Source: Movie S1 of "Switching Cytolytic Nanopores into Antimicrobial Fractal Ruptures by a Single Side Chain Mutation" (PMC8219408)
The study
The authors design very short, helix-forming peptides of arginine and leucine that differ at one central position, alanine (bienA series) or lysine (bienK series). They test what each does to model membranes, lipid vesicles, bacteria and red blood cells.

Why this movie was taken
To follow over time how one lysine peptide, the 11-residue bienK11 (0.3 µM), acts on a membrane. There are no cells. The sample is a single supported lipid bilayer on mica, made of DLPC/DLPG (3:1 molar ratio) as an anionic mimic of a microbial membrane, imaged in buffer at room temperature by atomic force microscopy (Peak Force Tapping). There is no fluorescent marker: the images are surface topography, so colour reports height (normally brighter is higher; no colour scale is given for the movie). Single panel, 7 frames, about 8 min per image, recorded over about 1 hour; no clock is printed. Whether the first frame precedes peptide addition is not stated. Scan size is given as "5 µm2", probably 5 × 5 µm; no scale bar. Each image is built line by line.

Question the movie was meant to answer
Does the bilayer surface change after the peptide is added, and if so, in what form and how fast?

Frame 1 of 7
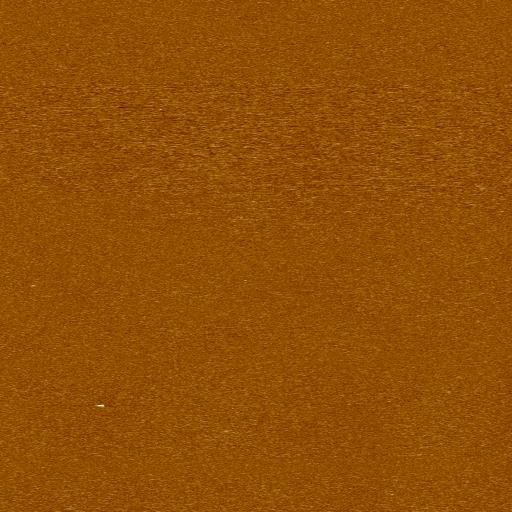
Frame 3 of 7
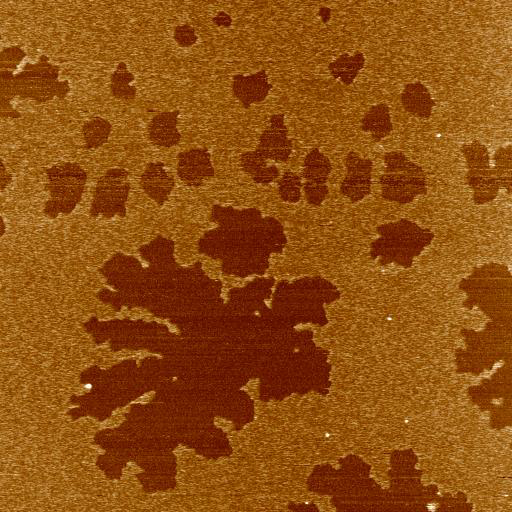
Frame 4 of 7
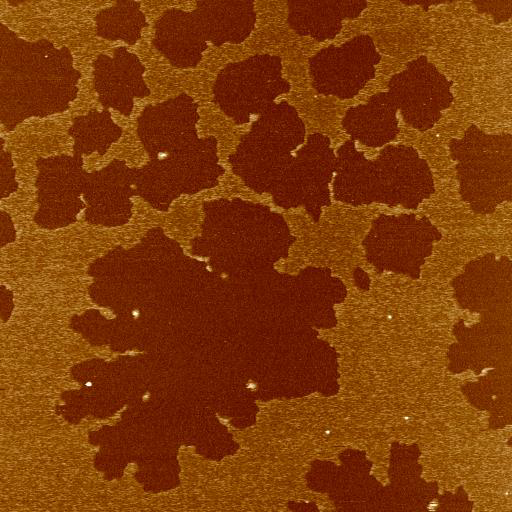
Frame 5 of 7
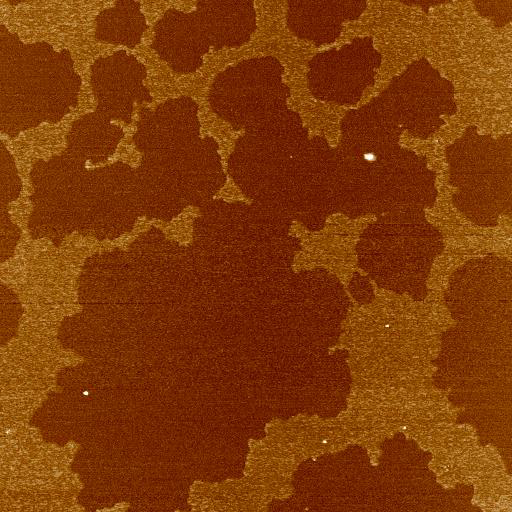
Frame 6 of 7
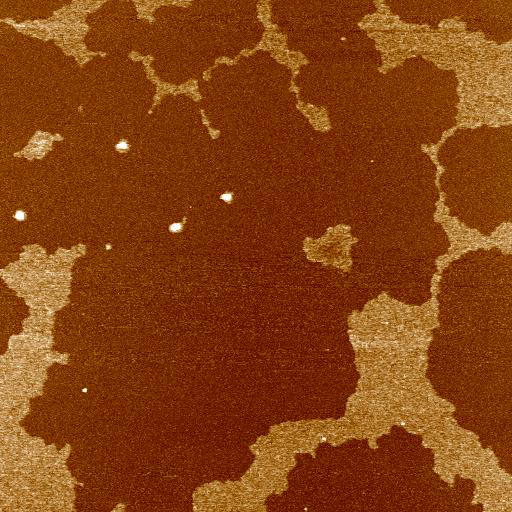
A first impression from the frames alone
Two kinds of opening coexist: micrometre-wide flower-shaped patches and small compact holes. Frames: in frame 3 three openings (two cut by the field edge) have petals and inward-pointing strips, while about two dozen others are compact. By frame 4 the upper holes are later in their history, yet they are still only a few hundred nm to under 1 µm wide (if the scan is 5 µm wide) and have not become flowers. Scan timing alone therefore does not explain the size difference, which goes beyond the notes' time-gradient reading. Inference: a brief fast rupture, perhaps driven by tension from inserted peptide, may have made the flowers before slow edge erosion took over. They could also be merged clusters of many nuclei, with strips as leftover walls. Known from other work: floral ruptures with pinned threads occur in stacked bilayers.

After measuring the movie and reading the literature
One big flower-shaped rupture among small compact holes
In one membrane treated with a short antimicrobial peptide, a single complete flower-shaped opening about two micrometres wide appeared alongside some twenty small compact holes, and afterwards the edges of both crept outward at a similar slow speed, which suggests but does not prove that the flower formed in an earlier, faster step.

The flower's birth falls between two images, the moment of peptide addition is unknown and there is one movie, so its cause cannot be tested here. The observation can.

Frame 2 shows no opening. Frame 3 holds one complete lobed patch of about 42,000 px and 20 compact openings of 100-3,000 px. Two other lobed patches are cut by the field edge and pass no deep-strip test (0 of 2), so the flower class is n = 1.

Could scan order explain the size difference? Edge advance falls down the image in one frame pair and rises in the next, which shows alternating down and up scans. The upper holes are hence seen again 10-15 minutes later, and single ones are still under 1 um wide. Scan order alone fails, as the reader said. But several compact holes have merged into lobed composites by then, so the upper field does not stay simple.

Once formed, the flower's outward edge moves at 0.92 px/min, about 9 nm/min. The median of 24 other objects is 0.83, and 8 of 24 are faster. Within the flower values run from 0.42 to 2.04, so similar is justified and equal is not. At this pace petals 140-170 px from the middle would need over two hours, yet the place was intact about eleven minutes before, if frames 2 and 3 are continuous. A faster first stage is inferred if there was one origin. Compact holes also seem too big for their age, so they may have begun fast too.

Merging remains the chief rival. Round nuclei merged in simulation never produced the flower's four deep narrow strips (0 of 60 in six settings), and frame-4 mergers have none, or one in one of two when scaled to size. Against this, the large frame-5 merger, which contains the flower, has eight, and PMC5102442 builds floral pores from merging pinned nuclei. Late birth of compact holes has only two firm cases. Tension is untested. Similar brightness argues against two depths.

The source paper states that ruptures begin rapidly and proceed more slowly and prints this mixture without comment; a bienK8 still shows it too. Its "marginal" change over the hour is 29.5% to 83.8% opened area here.

Verdict: a real mixture in one field, of a kind known from double bilayers, with a partly printed explanation. What is added is the description and the similar late edge speed. Imaging a flower's birth would decide.

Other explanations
1. Flower formed by merging of many nuclei (about 30%). For: compact holes merge into lobed composites with leftover strips by frames 4-5; the frame-5 merger has 8 deep narrow strips; PMC5102442 simulates floral pores as merged pinned nuclei with threads. Against: round-nuclei model 0 of 60 in each of six settings; frame-4 clusters 0 of 2, or 1 of 2 size-scaled with 1 strip against the flower's 4. Pinned nuclei were not modelled.

2. Scan timing alone (about 5%). For: size in frame 3 rises down the image, as scan order would give. Against: single upper holes seen 10-15 min later remain compact.

3. Tip, flow or local substrate effect on where holes start (about 10%). For: compact holes are confined to the upper area, interiors are streaky in rows 160-200 (SD 13.6-14.2, against 7-13 elsewhere), and the bienK8 still also has them above. Against: row clustering not significant (6 in 25 px, null mean 5.2, p = 0.32); holes persist and grow.

4. Two mechanisms, compact = full-depth pores (about 5%). Against: similar brightness of both kinds; Fig S5 bienK8 profile through small holes about 1.5 nm, not about 3 nm, though that is another peptide.

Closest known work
Nearest outside paper, opened in passages: PMC5102442. Stacked double bilayers give floral ruptures with leftover threads, small circular pores and fractal ruptures; simulations link the forms to pinning-site number and shear modulus, and make floral pores by merging of nuclei. Same: floral shape, threads, both floral and circular openings in one membrane type. Differs: no peptide, a whole distal bilayer; the passages read do not show both kinds in one field.

Source PMC8219408, opened: same images; fast-then-slow stated, mixture printed but not described.

PMC10672887 and PMC8465339: search openings only, not opened; no statement about the mixture can be made from them.

Left as new, within what was read: the measured similar late edge speed of 1 flower and 24 other openings, and the explicit description of the mixture.

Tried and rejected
Solidity and circularity as discriminators: mergers overlap the flower. Depth/width ratio alone: a frame-4 merger reaches 10.4, so a depth limit was added after seeing that; the limit is post hoc. Strips as proof of a single origin: weakened by 8 strips in the frame-5 merger. Row alignment as proof of tip nucleation: p = 0.32. Ten "new" holes in frame 4: reduced to 2 firm ones. Equal speed at every row: not supported, 0.42-2.04 px/min within the flower. Brightness as depth: small, overlapping, uncalibrated.

